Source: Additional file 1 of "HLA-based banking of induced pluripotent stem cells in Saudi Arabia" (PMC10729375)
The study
The authors analyse a Saudi donor registry to see how many HLA-homozygous iPSC lines a national cell bank would need. As a pilot, they reprogram blood erythroid progenitors from one HLA-homozygous donor with non-integrating episomal plasmids into two iPSC clones, then test pluripotency, differentiation and genome integrity.

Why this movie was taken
It is part of the differentiation tests. Cells of clone HLA-iPS#2 were plated on Matrigel in 12-well plates and taken through a stepwise commercial ventricular cardiomyocyte kit (media A, B and C, then maintenance medium, up to 20 days). This is a single-panel, transmitted-light view of the living culture at 10X. No fluorescent marker is described; the green-blue tint is not explained and should not be read as a label. Scale bar 100 µm. The exact day of filming, frame interval and real duration are not given, and no clock is printed.

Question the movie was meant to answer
Do the differentiated cells show any movement of their own, and if so, what is its pattern over time and across the field?

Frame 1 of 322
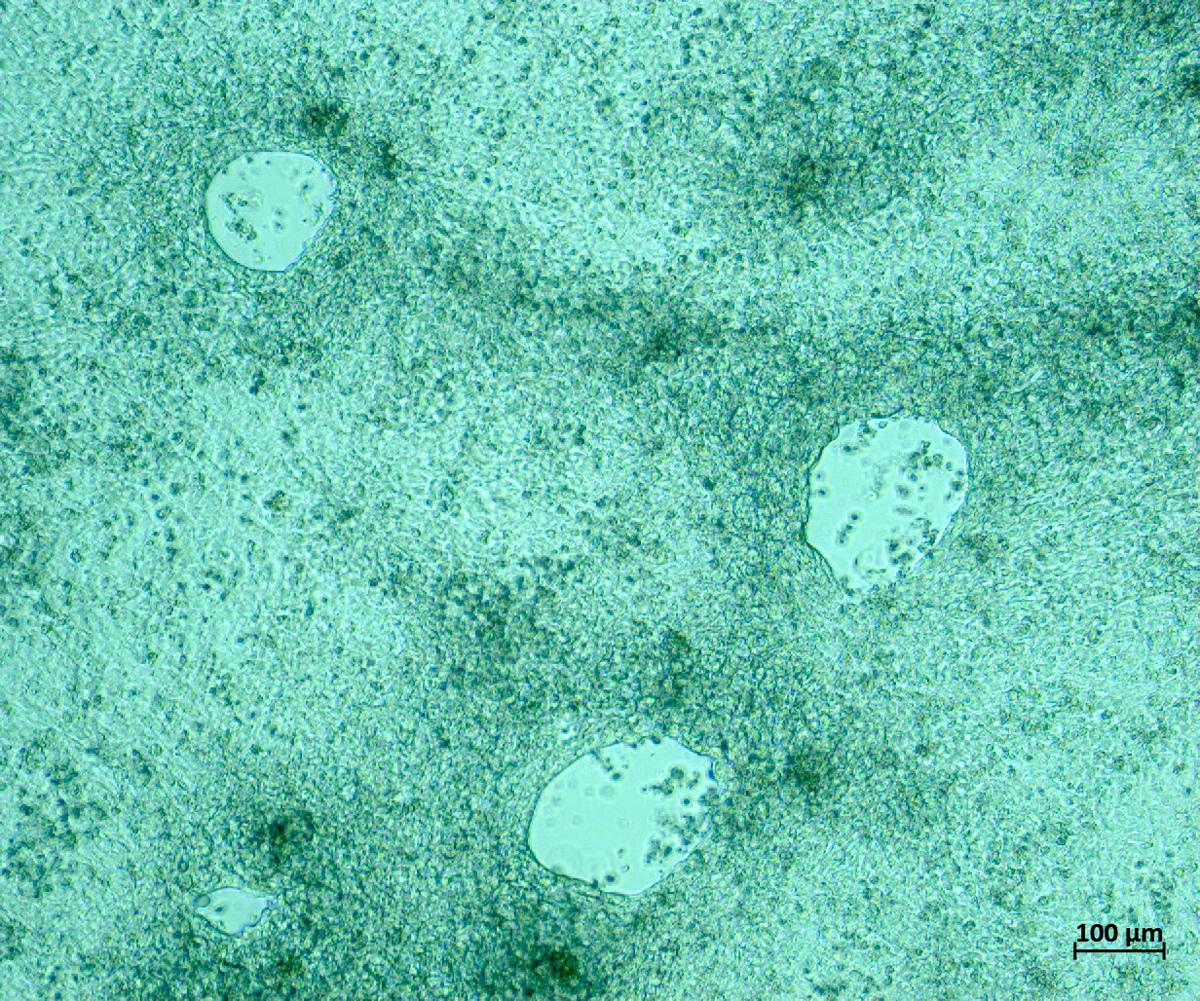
These human iPSC-derived cells have formed a crowded, nearly continuous sheet on Matrigel after being steered toward ventricular cardiomyocytes. Kits of this type usually pass cells through mesoderm and cardiac progenitor stages by switching Wnt signalling on and then off. In other iPSC cultures, the resulting immature cardiomyocytes fire spontaneously: the membrane depolarises, calcium enters and triggers further release from the sarcoplasmic reticulum, and myosin shortens the sarcomeres. Gap junctions pass the excitation on, so coupled cells contract together, while poorly coupled patches keep separate rhythms. The movie tests whether this sheet moves by itself, how regularly, and how far the motion is shared.

The sheet is dense but uneven. Darker ridges and knots probably mark places where cells have piled up or condensed, since contrast here comes from thickness and refraction, whereas paler areas are thinner. Four gaps interrupt it, the larger ones about 140–200 µm across. Their smooth, rounded rims suggest that bordering cells are joined and under tension, and the round bodies inside are probably shed or dying cells. The rims should show any pull clearly. One still frame cannot reveal beating, and without a marker it cannot separate cardiomyocytes from stromal cells.

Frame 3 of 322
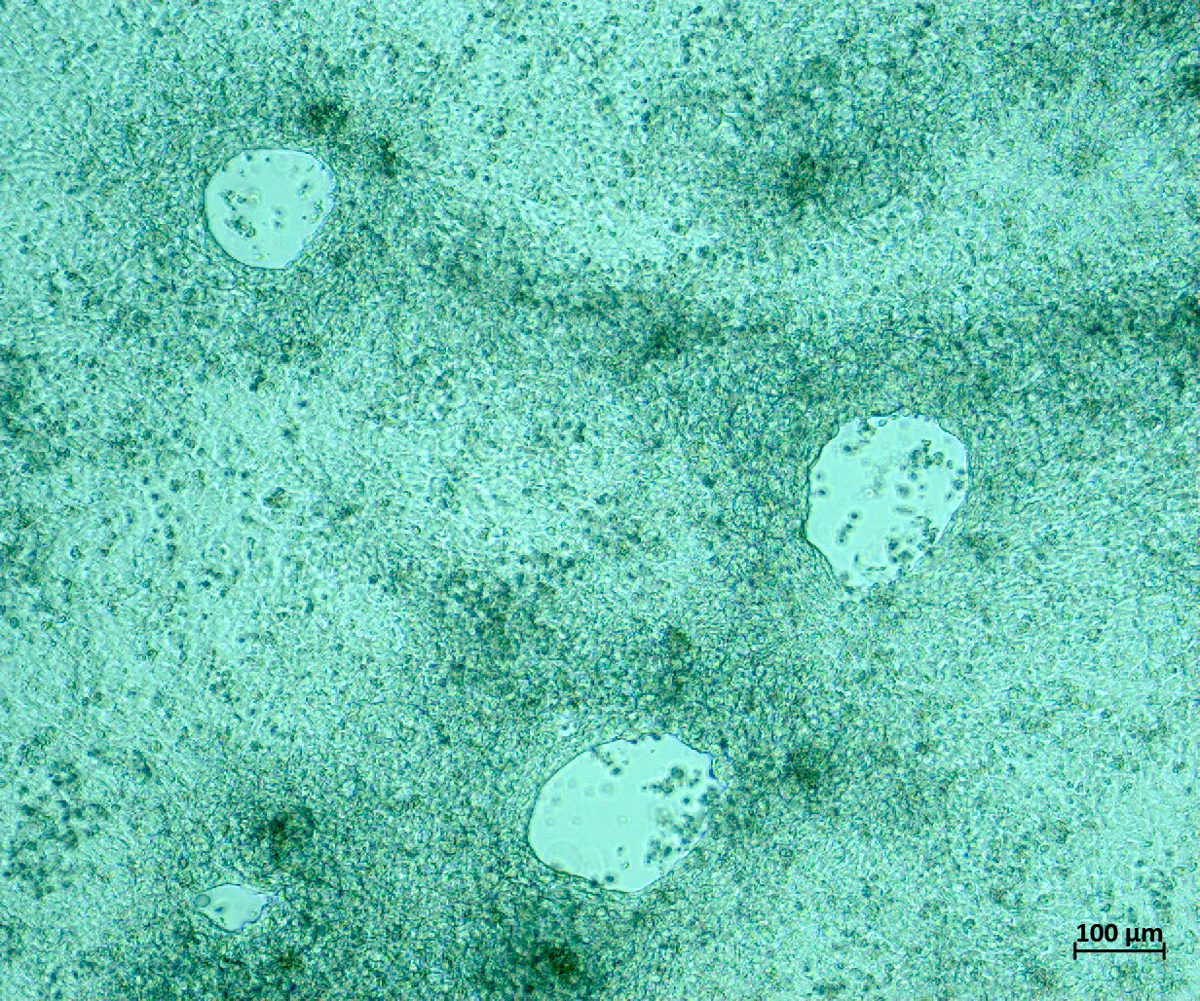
The sheet is creeping slightly, more like tissue settling after an earlier movement than the start of a pull, because the creep is already slowing. Tissue around the smallest gap shifts about 3 µm in the first frame step and 1 µm in the second. Three gaps move about 2–4 µm in all, the right-hand gap about 1.5 µm, and cells at the upper right corner do not measurably move. Stage drift should carry every cell equally, so this gradient favours motion within the tissue, probably cells and matrix easing back to rest after cardiomyocytes shortened.

Several round bodies in the right-hand, lower and smallest gaps stay in place to within about 1 µm while the rims creep past, which also argues against a nudge to the whole dish. A clump in the upper left gap moves with its rim and is probably attached. The gaps keep their size and outline, so the bordering cells are not visibly squeezing or opening them. Two steps cannot establish beating; a fast pull with a return, and then a repeat, would be the deciding evidence.

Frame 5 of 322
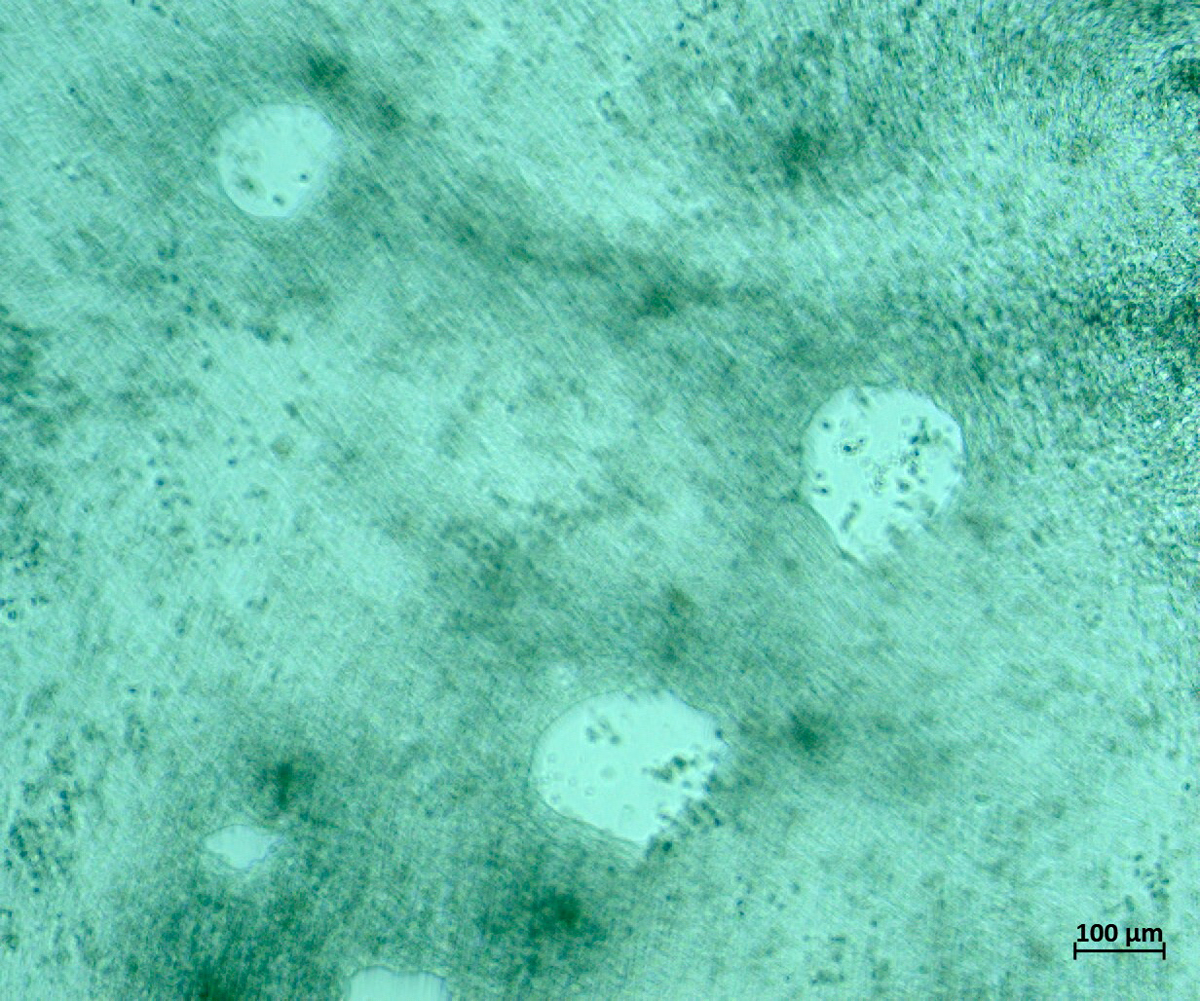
The sheet now contracts strongly, which is the clearest evidence yet that these cells move by themselves. After staying almost still for one more frame, the tissue is abruptly hauled toward its upper edge by about 30–65 µm over most of the field, fast enough to streak cell detail, and a fifth gap is drawn into view. The pull is uneven: cells around the smallest gap travel farthest and those along the right margin move only about 8–16 µm, so most of the gaps also draw slightly closer together.

Several round bodies in the two largest gaps stay nearly in place while the rims slide past them, so they probably rest on the Matrigel, and a nudge to the dish cannot explain the motion. Coupled cardiomyocytes probably shorten together after a calcium rise, dragging passive neighbours. The gaps keep nearly their size, so their bordering cells are mostly carried along. Relaxation and rhythm remain to be seen.

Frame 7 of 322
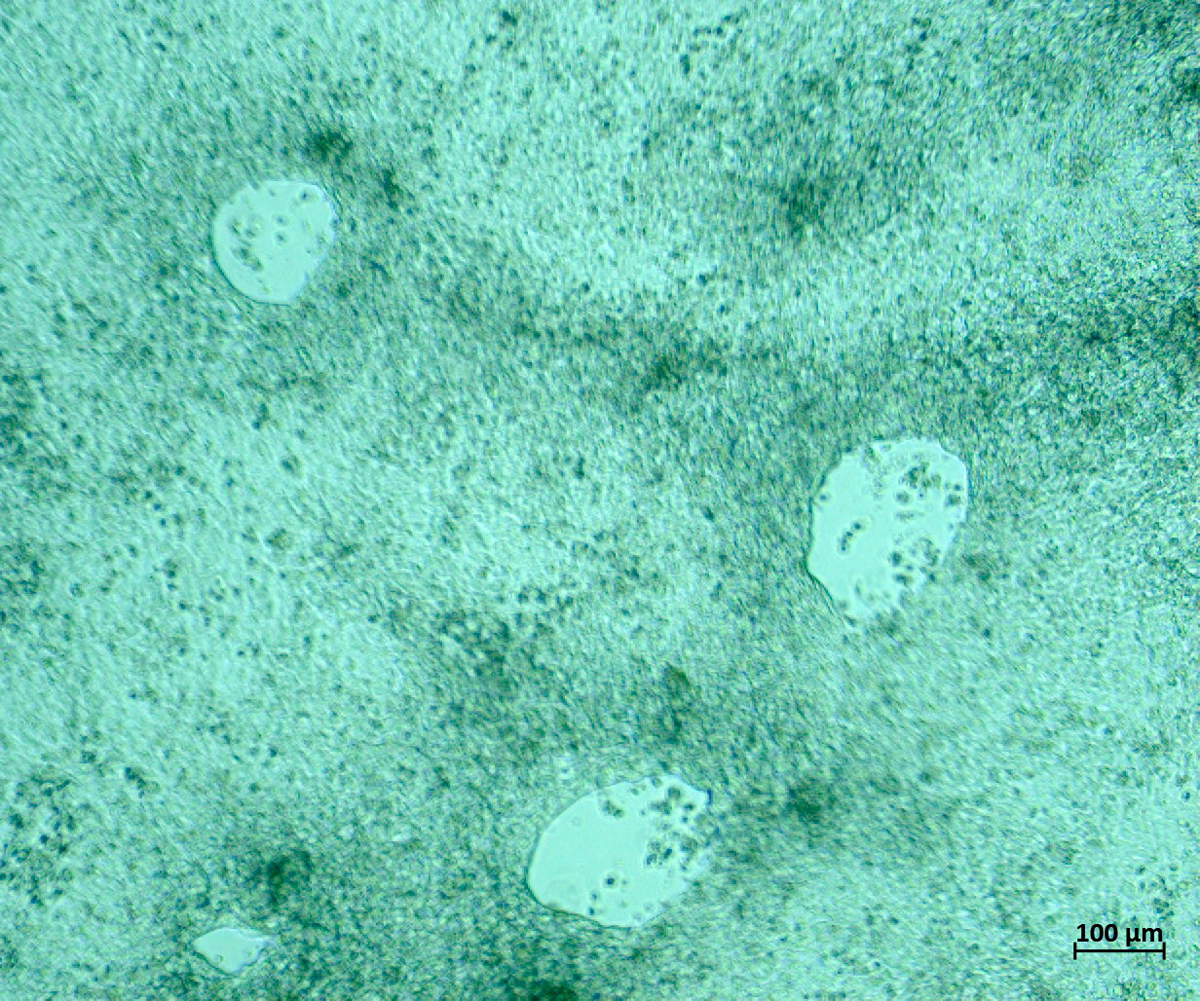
The sheet now gives the return that a contraction needed, and swings well past rest. Cells and gaps swing back the opposite way, carrying the fifth gap out of view. Tissue around the smallest gap returns farthest, about 115 µm, and that around the right-hand large gap about 65 µm; the right margin moves least, about 15 µm in its upper part and 35 µm lower down. The gap beside the dark knots slows in the second step as the smallest gap keeps its pace, and cell detail is sharper by the end. Loose bodies in the two largest gaps hold their place as the rims slide past, so this is not dish movement.

Probably calcium is pumped back into the sarcoplasmic reticulum, myosin releases, and stretched matrix and passive neighbours pull the cells back. That alone would end at the position held before the pull, yet the tissue goes about 45 µm beyond it at the smallest gap and about 30 µm at the right-hand gap. Either it overshoots, or other cells now pull the opposite way. The smallest gap moves away from the others and the right-hand gap becomes longer, from about 184 to 208 µm, as expected when tissue lengthens unevenly. One cycle does not establish a rhythm.

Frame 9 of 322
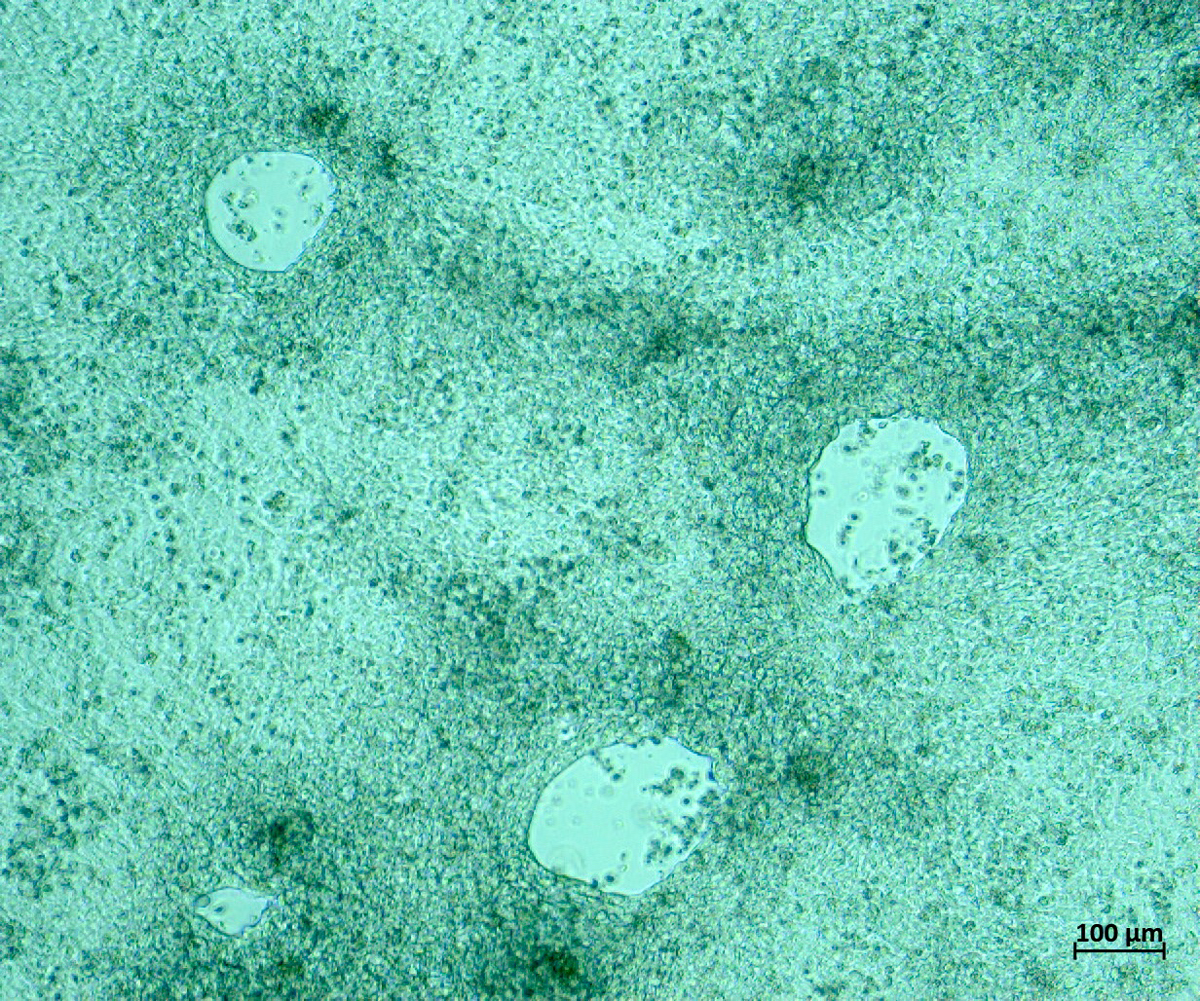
The sheet reverses again, and its cells are hauled back in the direction of the first pull. Tissue around the smallest gap and the lower large gap moves about 40 µm, that around the right-hand gap about 27 µm, and cells at the upper right corner hardly move. Most of the shift happens in the first step, which streaks the cells. They then slow and look sharp, as if settling. The gaps draw roughly 12 µm closer together, so the sheet between them shortens slightly.

This could be a second, weaker contraction. Yet pull, return and this move nearly cancel, so I favour recovery from the overshoot suggested earlier: probably stretched matrix and neighbouring cells springing back, or cardiomyocytes outside the field letting go. Several bodies in the two largest gaps again stay nearly put. In the upper left gap one clump travels about 33 µm with its rim, so it is probably attached to the sheet, while others move only about 10 µm and are at most loosely held. A pause followed by another large pull would establish a beat.

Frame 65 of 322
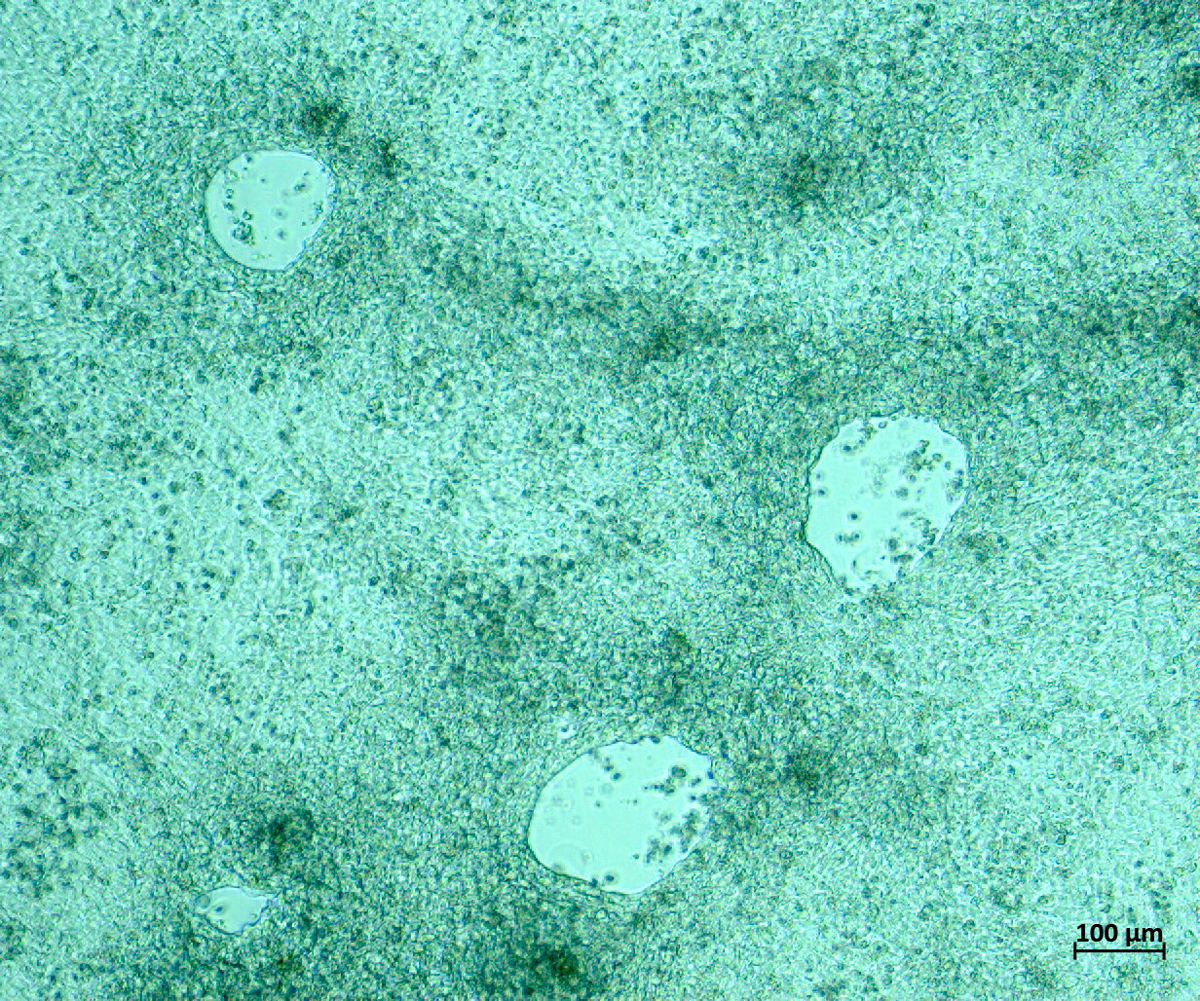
The sheet has a repeating beat and rests at almost the same position as in frame 9. In the latest cycle its cells are still for about three frames. They are then hauled upward within one or two, swing back past rest over the next two, and creep home by frame 65, about eight frames per beat. The smallest gap travels roughly 45 µm one way and about as far beyond rest the other, while the right margin again barely moves. A cycle this consistent with the first probably reflects spontaneous pacing, with gap junctions carrying the excitation.

The gaps keep their size and rims, so repeated beating has caused no visible tearing or lasting stretch. The final move is confirmed as recovery, not a second beat. I would revise the overshoot, though: tissue in viscous medium should coast little, so the downward swing, along a differently slanted path, is more likely a later-contracting region pulling back.

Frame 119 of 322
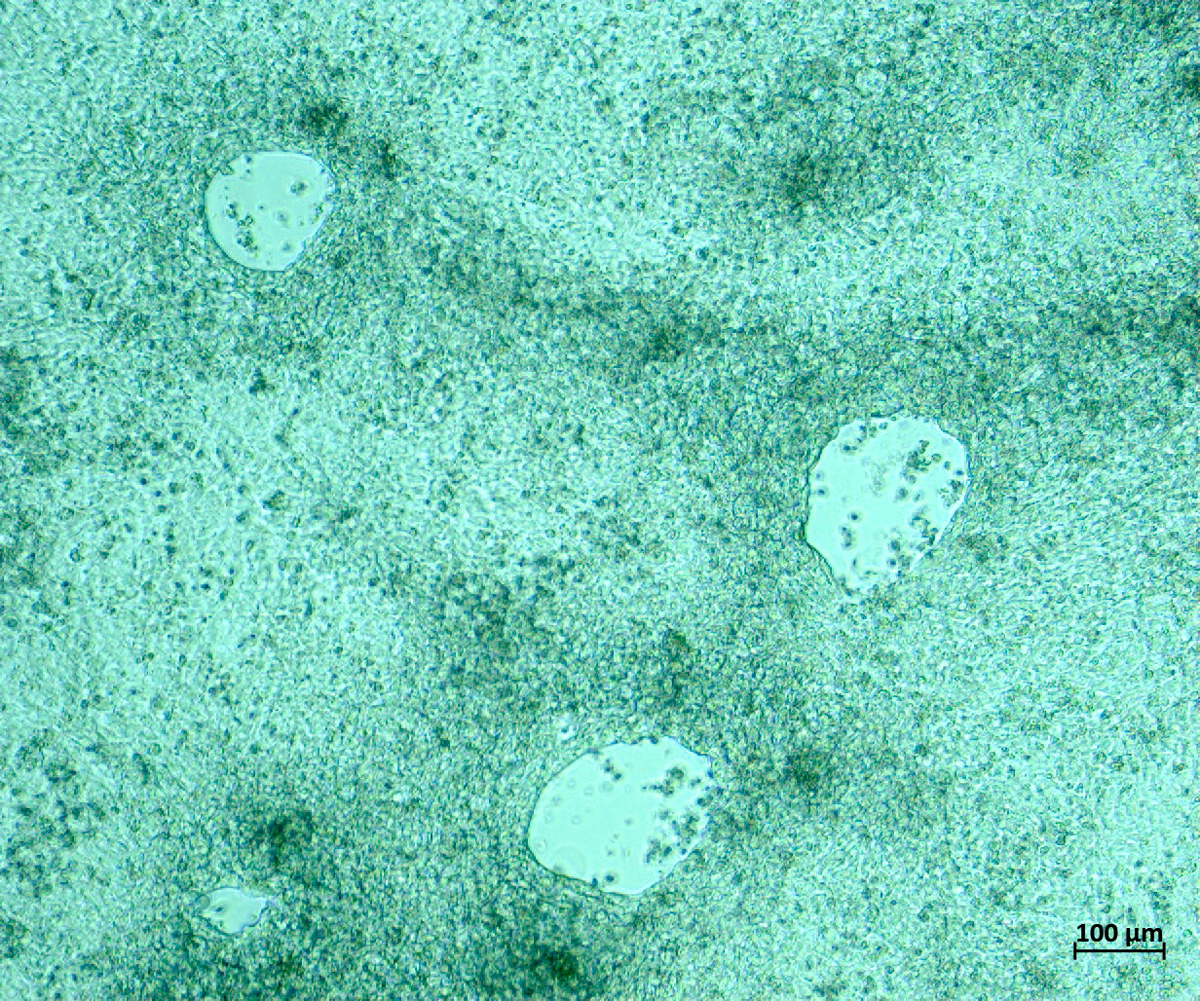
The sheet is still beating in the same pattern, and between beats it relaxes to almost the same position as at frame 65. The latest cycle again takes about eight frames: the cells lie still for roughly three, are hauled upward within one, swing past rest over the next two and settle over the last two. The gaps keep their outlines, so the sheet shows no tearing or lasting shortening. The bodies in the upper left gap have rearranged slightly, so some are probably loose.

The two strokes spread differently. The upward pull moves tissue around the smallest gap about 65 µm but the right-hand gap only about 30 µm, whereas the downward swing carries them about 45 and 30 µm past rest. The right-hand tissue therefore travels equally far each way, while the tissue around the smallest gap is pulled farther up than down. An elastic rebound should roughly retrace the first pattern, so this favours a second region contracting slightly later, probably reached by conduction through gap junctions. Without a calcium or voltage signal, that remains a guess.

